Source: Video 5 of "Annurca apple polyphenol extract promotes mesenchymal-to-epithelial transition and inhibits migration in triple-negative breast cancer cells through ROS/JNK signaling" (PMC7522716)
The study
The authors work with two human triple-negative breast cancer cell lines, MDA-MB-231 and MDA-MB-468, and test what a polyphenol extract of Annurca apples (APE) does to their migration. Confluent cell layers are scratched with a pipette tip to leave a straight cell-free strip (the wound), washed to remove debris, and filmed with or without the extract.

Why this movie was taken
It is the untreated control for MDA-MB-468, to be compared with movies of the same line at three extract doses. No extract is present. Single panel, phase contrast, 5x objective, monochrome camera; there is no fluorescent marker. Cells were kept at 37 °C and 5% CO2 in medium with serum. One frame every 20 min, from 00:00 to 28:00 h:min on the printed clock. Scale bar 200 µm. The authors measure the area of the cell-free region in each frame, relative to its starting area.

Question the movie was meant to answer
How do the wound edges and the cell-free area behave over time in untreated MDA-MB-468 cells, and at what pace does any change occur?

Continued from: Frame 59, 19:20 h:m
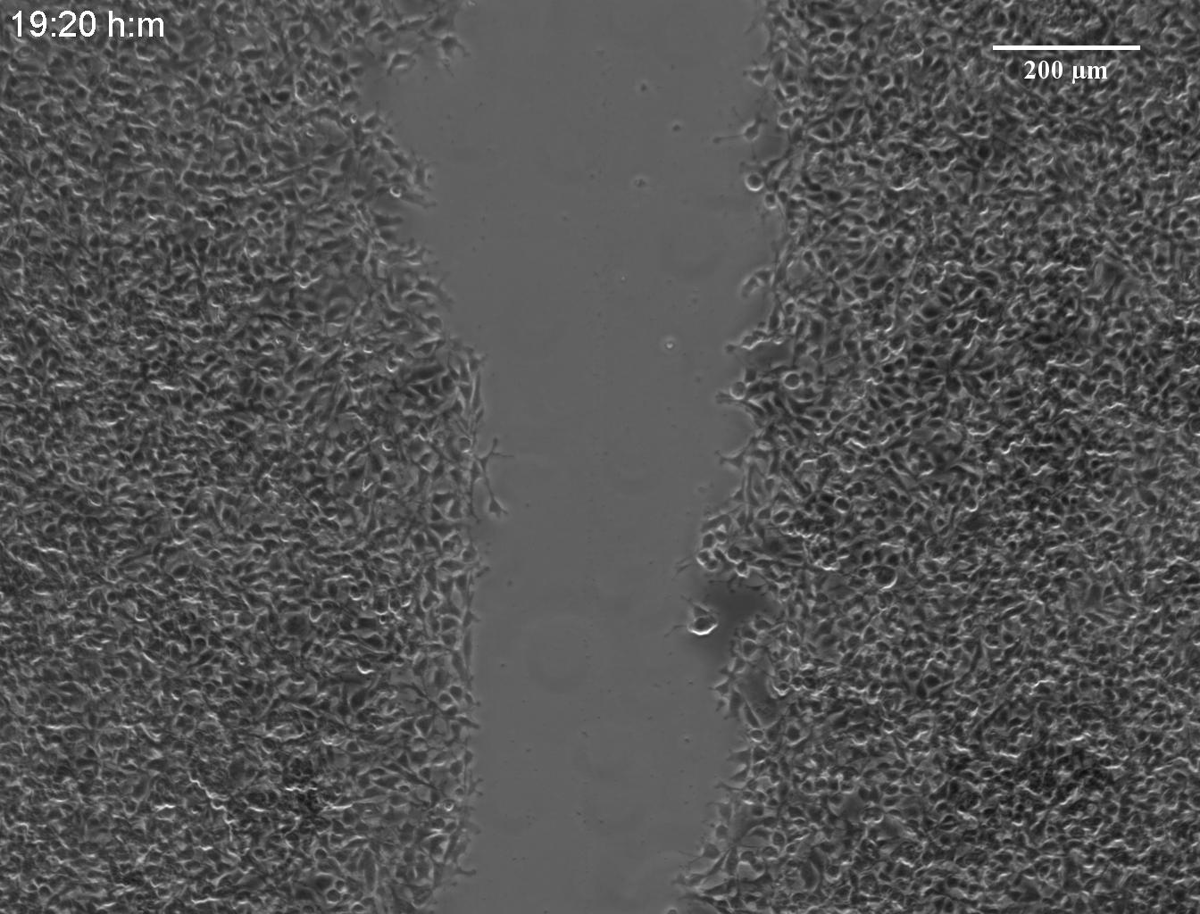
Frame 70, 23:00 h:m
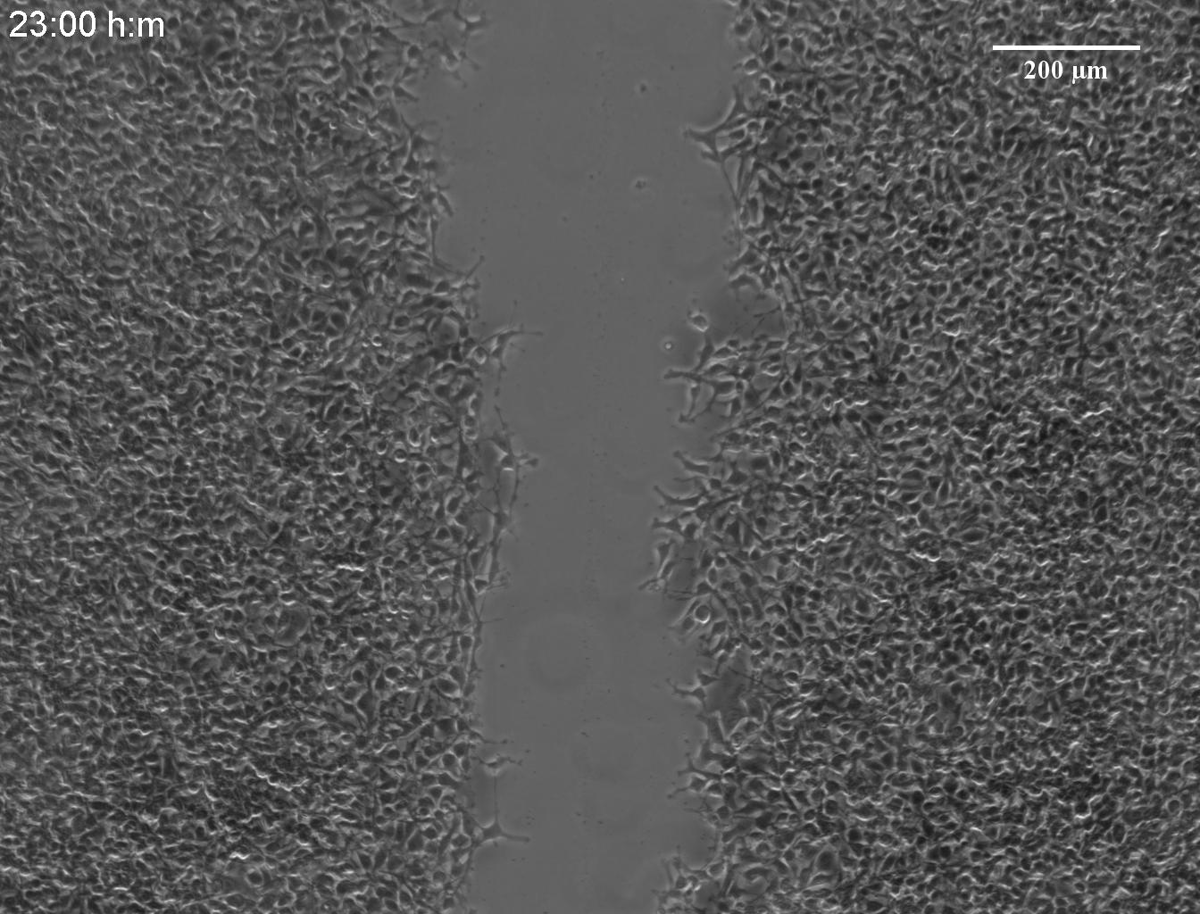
The two sheets keep closing at a pace close to the last interval's, averaging about 10 µm/h per side. The gap narrowed by a further 20% or so, to about a third of its starting width. The right sheet now does most of the work, gaining about 50 µm on average against under 30 on the left, where the lower margin barely advanced beyond a few branched cells. This reverses the 12:40 imbalance, so local speed fluctuates rather than belonging to one side. The narrowest stretch is still about 180 µm wide, too far for contact between fronts to explain the left's lag.

The uppermost left recess has partly filled. On the right, neighbours advanced past the stalled bulge and elongated cells just above it now lead, again fitting shared leadership. The rounded cell at the old tip changed shape around 20:00 and became a bright, lobed cluster of two or more cell bodies from about 20:20 to 21:20; by 21:40 only one small rounded cell remained, beside spread ones. A slow division with one late-spreading daughter would fit, though neighbours crowd the cluster. The sheet then grew past it.

Higher up, a small oval cell has stood slightly ahead of the margin since about 21:40, beside a smooth dark area. Its link to the sheet is not visible.

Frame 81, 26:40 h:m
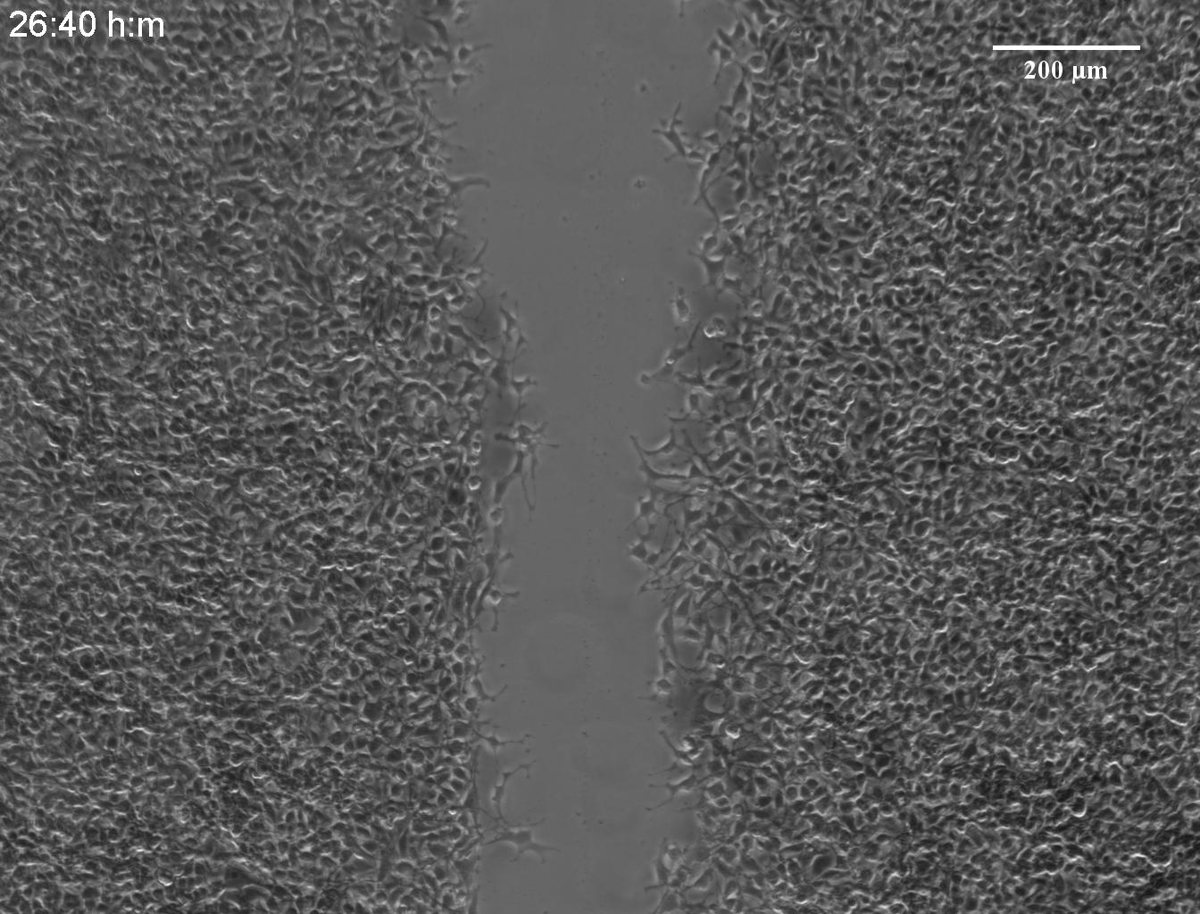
The two sheets keep closing the wound but have still not met, and their average pace has eased to about 7 µm/h per side. The gap narrowed by a little under 20%, to roughly 27% of its starting width. Opposing tips are about 100 to 130 µm apart at the closest point, too far for direct contact inhibition to explain the slowing; crowding or ageing medium are possible causes.

The left sheet's upper recess is catching up, gaining about 40 to 50 µm, while mid-margin the front barely moves and two of its leading cells very probably divide: both rounded by 23:40 to 24:00 and each was a pair by about 25:00, with neighbours' processes still spread around them. Division thus adds cells at the very edge while it briefly takes leaders out of crawling. The smooth area behind them was darkest around 24:20 to 25:20, then faded; the fine specks of the bare substrate can no longer be recognised there, which favours a thin lamella over a bridged pocket. A similar area low on the right shifted outward with its margin, again favouring cell material.

On the right, a branched tip cell stood apart around 24:40 to 25:00, then linked back by processes. The upper oval cell stays apart beside a separate elongated edge cell, the likeliest candidate for detachment.

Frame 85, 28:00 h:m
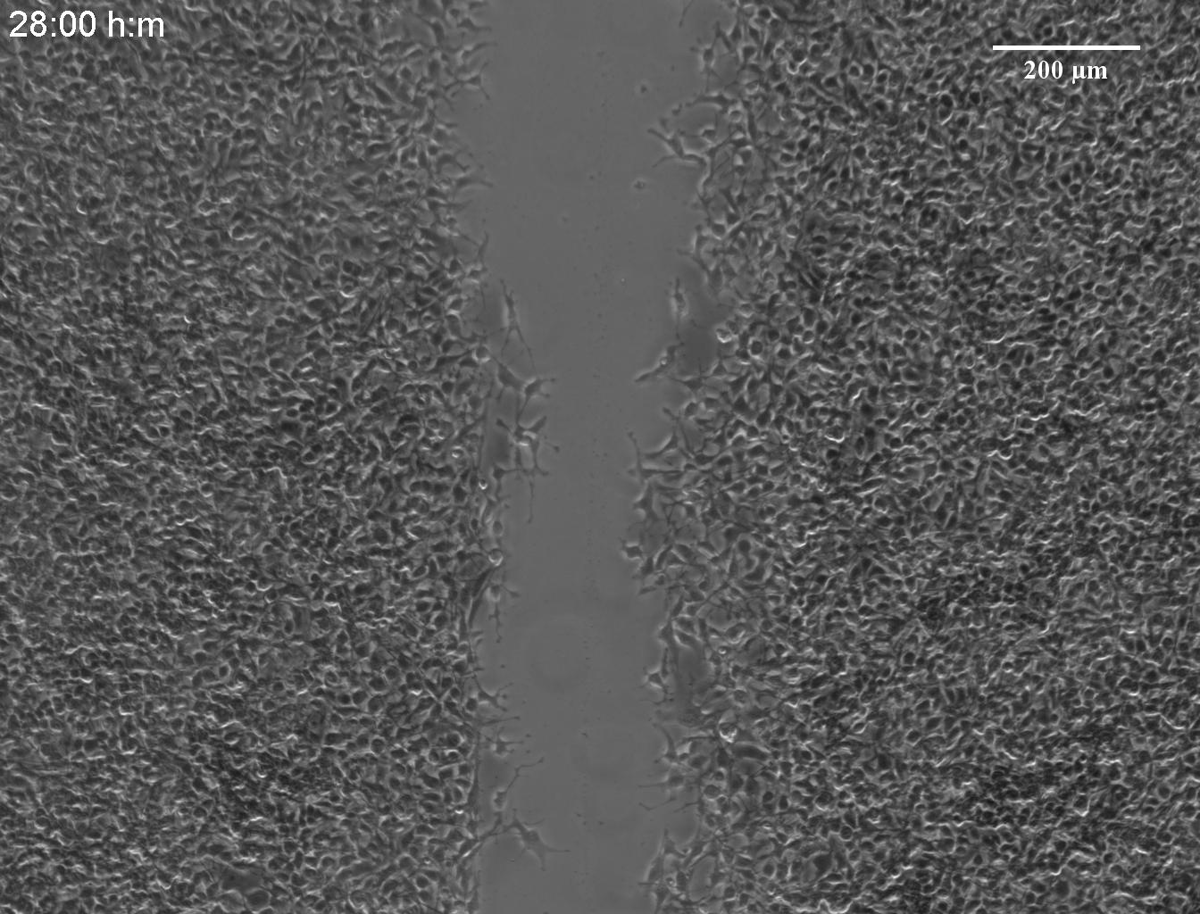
The two sheets are barely creeping together at the end of filming, and the wound remains open. Each margin gained only about 5 µm on average in 80 min, narrowing the gap by a few percent to about a quarter of its starting width. Opposing tips mid-margin remain about 100 µm apart. The average pace, perhaps 3 to 6 µm/h per side against about 14 at 10 h, fits the late slowing, though 80 min is short for judging speed. Followers remain densely packed, so a shortage of cells seems unlikely; crowding or ageing medium remain guesses.

The upper left margin still advances, whereas branched cells lower down mainly reshape and extend processes. On the right, the elongated edge cell fronts a smooth dark area that may be a lamella, and a nearby tip is a spread, branched cell held by processes. The small oval cell higher up still sits ahead of the margin with only a fine process visible. Overall, untreated MDA-MB-468 cells close the wound gradually as connected but uneven fronts; that one cell may have come loose, but no cell has crossed into the open gap.

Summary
Scratching gives two dense sheets of MDA-MB-468 cells a free edge. Cells at such an edge normally lose contact restraint, polarise and crawl by actin protrusion and integrin adhesion, while junctions couple them to followers. None of these molecules is labelled here.

Both sheets moved within 80 min. The gap, about 880 µm wide at first, fell to about 77% of its width by 06:20, 58% by 12:40, 48% by 16:20, a third by 23:00 and about a quarter at 28:00. Each side averaged about 18 µm/h in the first 4 h, about 14 from 4 to 8 h, about 12 until 16 h, about 10 until 24 h, and about 5 in the last 4 h.

The fronts stayed connected but uneven. Points and bulges led for hours, then neighbours drew level, and which side moved faster changed over time. Followers remained densely packed, so simple stretching is unlikely. Migration probably dominated; very probable divisions are visible among edge cells around 18:00 to 19:00 and 24:00 to 25:00, but their share of closure is unmeasured. Late edges carried elongated, branched cells. One small cell at the upper right may have come loose; none crossed into the open gap.

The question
Untreated MDA-MB-468 edges advance from both sides and shrink the cell-free area throughout, without closing it by 28 h. About 23% of the area was lost by 06:20, 42% by 12:40, 67% by 23:00 and 72–76% by 28:00. The pace is fastest in the first hours, declines gently to about 24 h, then drops more clearly; mid-margin tips still lie about 100 µm apart at the end.

The movie answers the question clearly for this field; the times above show it. These values come from one field. The movie cannot separate migration from division or show any effect of extract.

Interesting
1. Closure slows before the fronts meet, as compact margins (06:20) give way to branched cells with long processes (23:00, 28:00), especially low on the left. Protrusion may be losing its coupling to sheet advance, or medium may be ageing. In the paper's film of this line at the lowest extract dose, the pace also drops in the last hours with the gap still about 520 µm wide, so nearness of the fronts is not needed, though extract confounds that comparison. The slowing is fairly sure, its cause unknown. Test with fresh medium, division blockade, and junction and actin imaging.

2. Smooth areas, darker than the open gap, appear behind edge cells (12:40, 28:00). Darkness alone does not identify them, because open notches (01:20, 10:00) shade in the same way. The mid-left area (25:20) is probably a thin lamella, since the substrate's fine specks are no longer recognisable there; the others may be lamellae or bridged pockets. Test with membrane label and high-magnification or interference reflection imaging.

3. Leadership passes between cell groups: the right bulge led from the start, stalled around 19:20 and was overtaken by 23:00. Its leading cells rounded from 18:00 and at least one very probably divided; two edge cells on the left did so around 24:00 to 25:00 where that front barely moved. Division might therefore interrupt leading. The turnover is fairly sure, that link speculative. Test by tracking nuclear and cell-cycle reporters with traction measurements, and by ablating leaders.

